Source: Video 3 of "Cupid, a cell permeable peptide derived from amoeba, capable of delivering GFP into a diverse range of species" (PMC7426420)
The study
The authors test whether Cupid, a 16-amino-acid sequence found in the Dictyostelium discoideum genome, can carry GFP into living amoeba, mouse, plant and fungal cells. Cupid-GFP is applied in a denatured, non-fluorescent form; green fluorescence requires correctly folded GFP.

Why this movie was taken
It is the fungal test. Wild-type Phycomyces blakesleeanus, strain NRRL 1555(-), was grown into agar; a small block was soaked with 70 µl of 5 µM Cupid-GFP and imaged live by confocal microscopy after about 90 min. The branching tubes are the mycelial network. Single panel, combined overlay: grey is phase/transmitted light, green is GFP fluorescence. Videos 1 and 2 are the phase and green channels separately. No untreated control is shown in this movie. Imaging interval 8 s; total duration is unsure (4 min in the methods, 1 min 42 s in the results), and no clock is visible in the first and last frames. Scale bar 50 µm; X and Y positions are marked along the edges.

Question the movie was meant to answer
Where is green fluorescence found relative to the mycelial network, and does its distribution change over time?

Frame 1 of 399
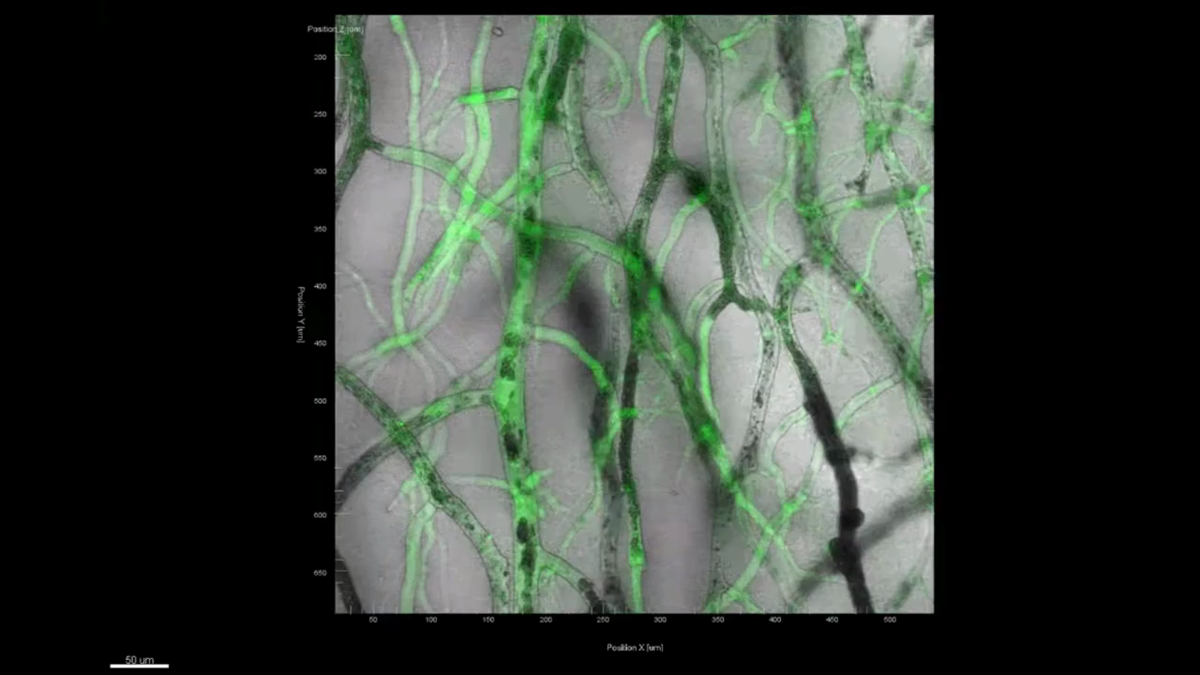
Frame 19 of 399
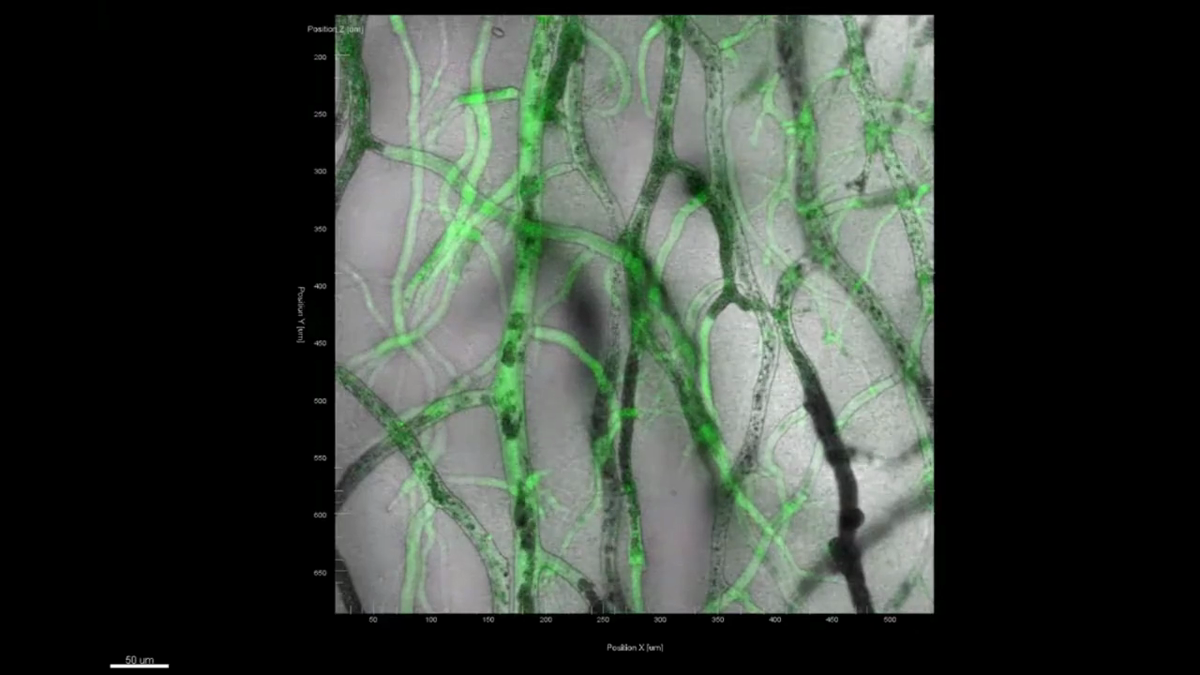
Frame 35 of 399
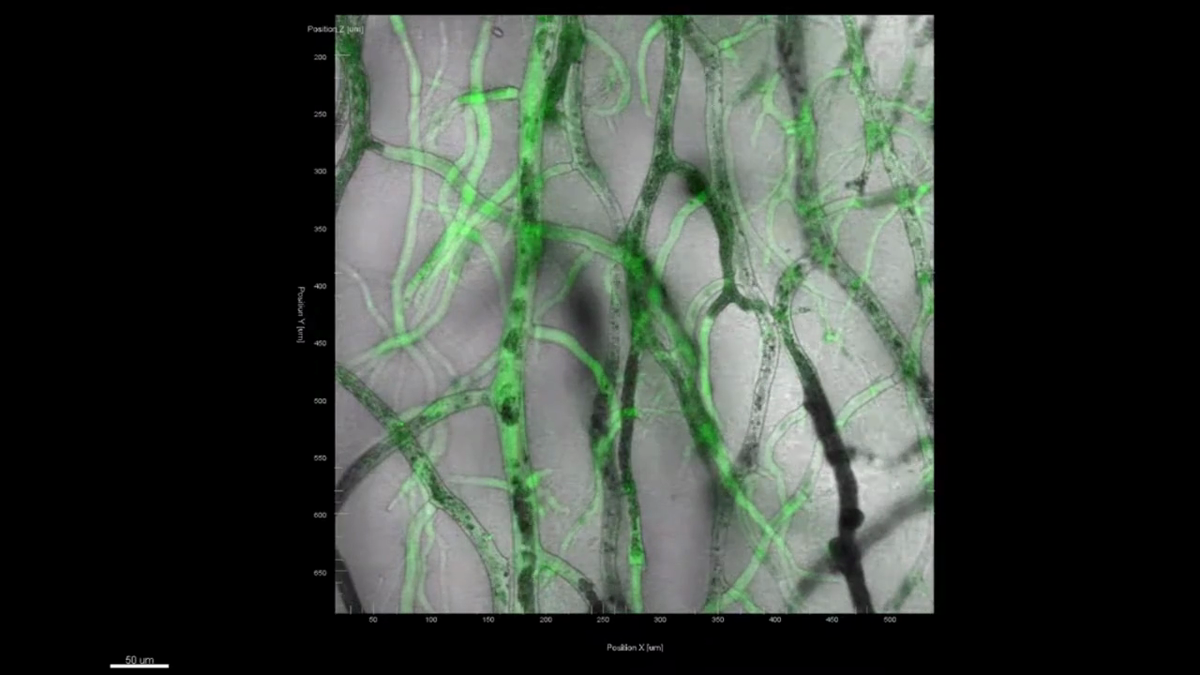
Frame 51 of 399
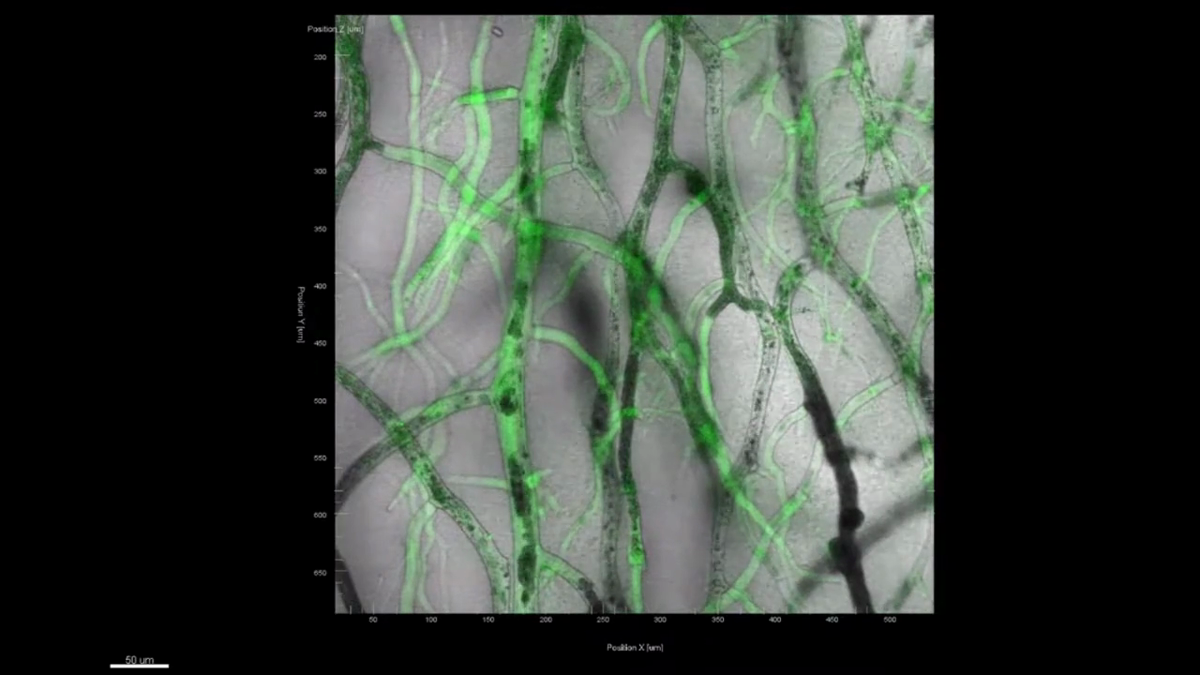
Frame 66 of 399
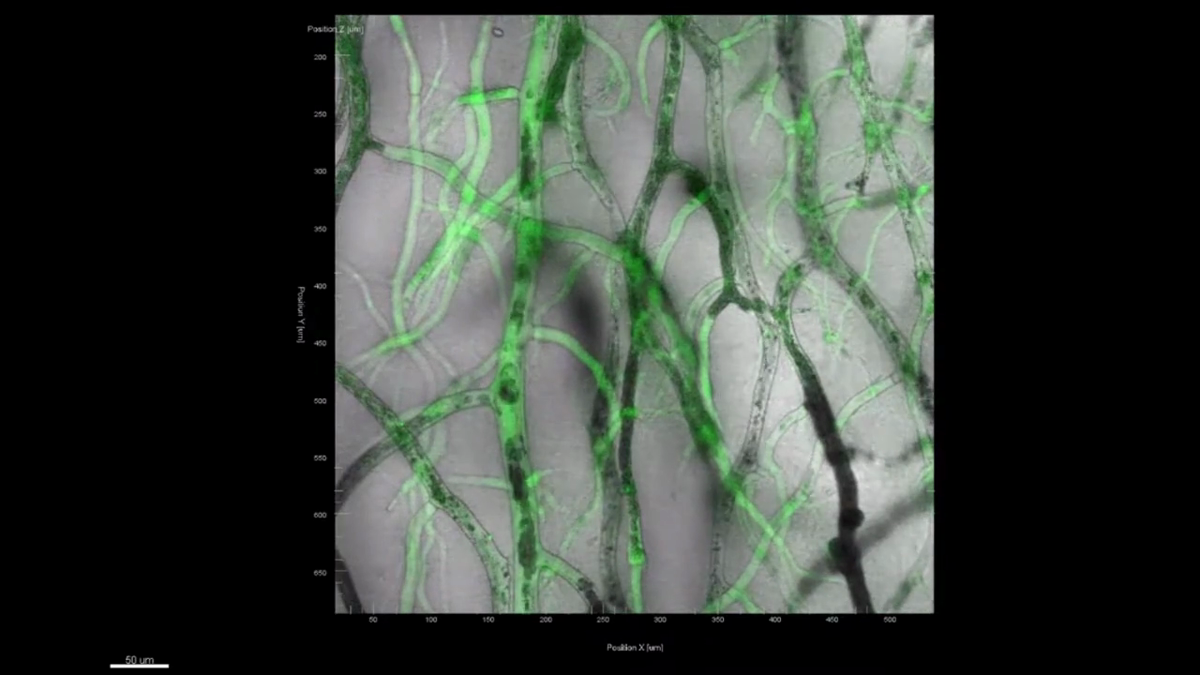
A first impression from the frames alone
GFP-channel signal is strongest in many smooth hyphae without visible contents and weak in several organelle-packed ones. Seen: many smooth hyphae with no visible moving granules are evenly bright, while several granular or packed hyphae are dim. The ranking holds throughout. Inference: signal may mark emptied or damaged segments that take up protein passively, or that autofluoresce, rather than peptide-driven entry into healthy cytoplasm. The wide trunk is a counterexample, being both streaming and bright. Organelles may also simply attenuate the overlay. This bears directly on how the fungal result should be read.

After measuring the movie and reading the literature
Some still, clear fungal tubes glow unusually brightly
In one field of a fungus soaked with a cell-entering green protein, 11 chosen clear, still tube segments were all brighter than 8 chosen segments with moving granules, and brightness jumps at fixed points, but an automatic survey found no such rule across the whole network.

The first reader saw that many smooth hyphae glow brightly while several organelle-packed ones are dim. The claim is true of clear examples but not shown for the network. An automated survey of 56-138 green segments found no relation between motion and brightness; at the loosest setting 27 of 85 still segments were dim and 17 of 44 moving ones bright. That survey mixes crossing and out-of-focus hyphae, and transmission-matched medians lean the claimed way, but it prevents a general statement.

Among segments I chose and judged to be in focus, all 11 smooth ones outshone all 8 with moving granules in every tenth of the movie. These choices were not blind. The smooth ones show little or no more phase motion than agar. The wide trunk is a real exception: bright clear fluid moves through it between dark clumps that exclude green.

Brightness also jumps abruptly. At 6 of 6 chosen junctions green rises two- to sixfold, over widths that mostly stay at 2-15 um with no consistent broadening; freely diffusing protein would have blurred them (calculation). Cross-walls are visible at 3 of 8 junctions examined and a transverse line at one more, but not at the sharpest step. The "blunt rod" is a side-branch base behind such a wall, with dark static contents. Against a simple wall reading, the trunk's moving arm also shows a two- to threefold drop in 3 of 5 time blocks. I infer that some segments are barrier-separated or hold immobile signal.

Whether bright segments are emptied or damaged is untested: no viability dye, no fungal H-GFP. One point counts against it. The paper reports that denatured Cupid-GFP stays dark in media and that folded Cupid-GFP aggregates and does not enter cells, so an emptied tube should lack what refolds it. Living clear branches with greater uptake explain the images at least as well. Autofluorescence is not excluded: the untreated panel is nearly black, but its faint glow follows a clear tube, and that field is dominated by a packed hypha.

The paper does not compare hyphal types and speaks of shared mycelial cytoplasm. Retraction septa and empty segments are known in other fungi. What remains is one field with uneven, step-like signal. It qualifies the fungal claim without refuting it. A viability dye, untreated clear branches, denatured H-GFP and bleaching one side of a step would decide.

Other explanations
1. Living clear side branches that took up or refolded more protein, plus organelles excluding GFP in packed hyphae: about 0.4. For: trunk clumps exclude green (r up to 0.87); refolding needs cell machinery by the authors' account. Against as sole cause: clear lumens of moving tubes G9 and G10 read 34-45 against 70-150 in smooth hyphae. Not excluded by any measurement.
2. Autofluorescence as main cause: about 0.15. For: in untreated Fig. 5b the only visible faint green lies along a clear tube, not the packed trunk. Against: it is barely above black, different field, display settings not stated; the trunk signal is mobile.
3. Attenuation, focus and selection of segments: about 0.2. For: green correlates with transmission in hand-traced segments (rho 0.52), opaque hyphae are darker than agar, some tubes start green several um past the wall, and the unselected survey is null. Against: 2 clear moving tubes judged in focus are dim; transmission-matched medians lean the claimed way.
4. Bleaching or saturation: signal falls 41.9->30.0 but ranks hold; saturation 5e-5 of pixels. Rejected.

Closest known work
Nearest: PMC10964749 (opened in passages, arbuscular mycorrhizal fungi): retraction septa separate filled from empty segments; FM4-64 shows filled ones; slight autofluorescence noted. Same kind of anatomy; there empty segments are dim and no protein is applied.
PMC7426420 (opened, source): same data, claims shared cytoplasm, does not separate hyphal classes.
PMC3098242 (opened in passages, Ustilago): retraction septa leave empty sections; no protein uptake.
PMC2695808 (opened in passages, Schizophyllum): septa can close; treats zygomycete cytoplasm as continuous.
PMC3637573 (abstract only): peptide-mediated protein entry in cyanobacteria.
Left as new: uneven, step-like Cupid-GFP-channel signal among hyphae in one Phycomyces field. Its cause is untested.

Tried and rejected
Network-wide rule: not supported by the automated survey. "Moving means dim": rejected by the trunk. Drift, saturation, bleaching: rejected. Attenuation as the whole cause: disfavoured by two clear moving tubes, not excluded. A step as proof of a wall: rejected, since a moving junction also shows an intermittent one. Compartment-specific bleaching: not used, ratios vary across the field with clipped background. First automatic step detector was confounded by crossings and replaced by short paths. Figure files could not be read by script (a check errored), so Fig. 5b was judged by eye.

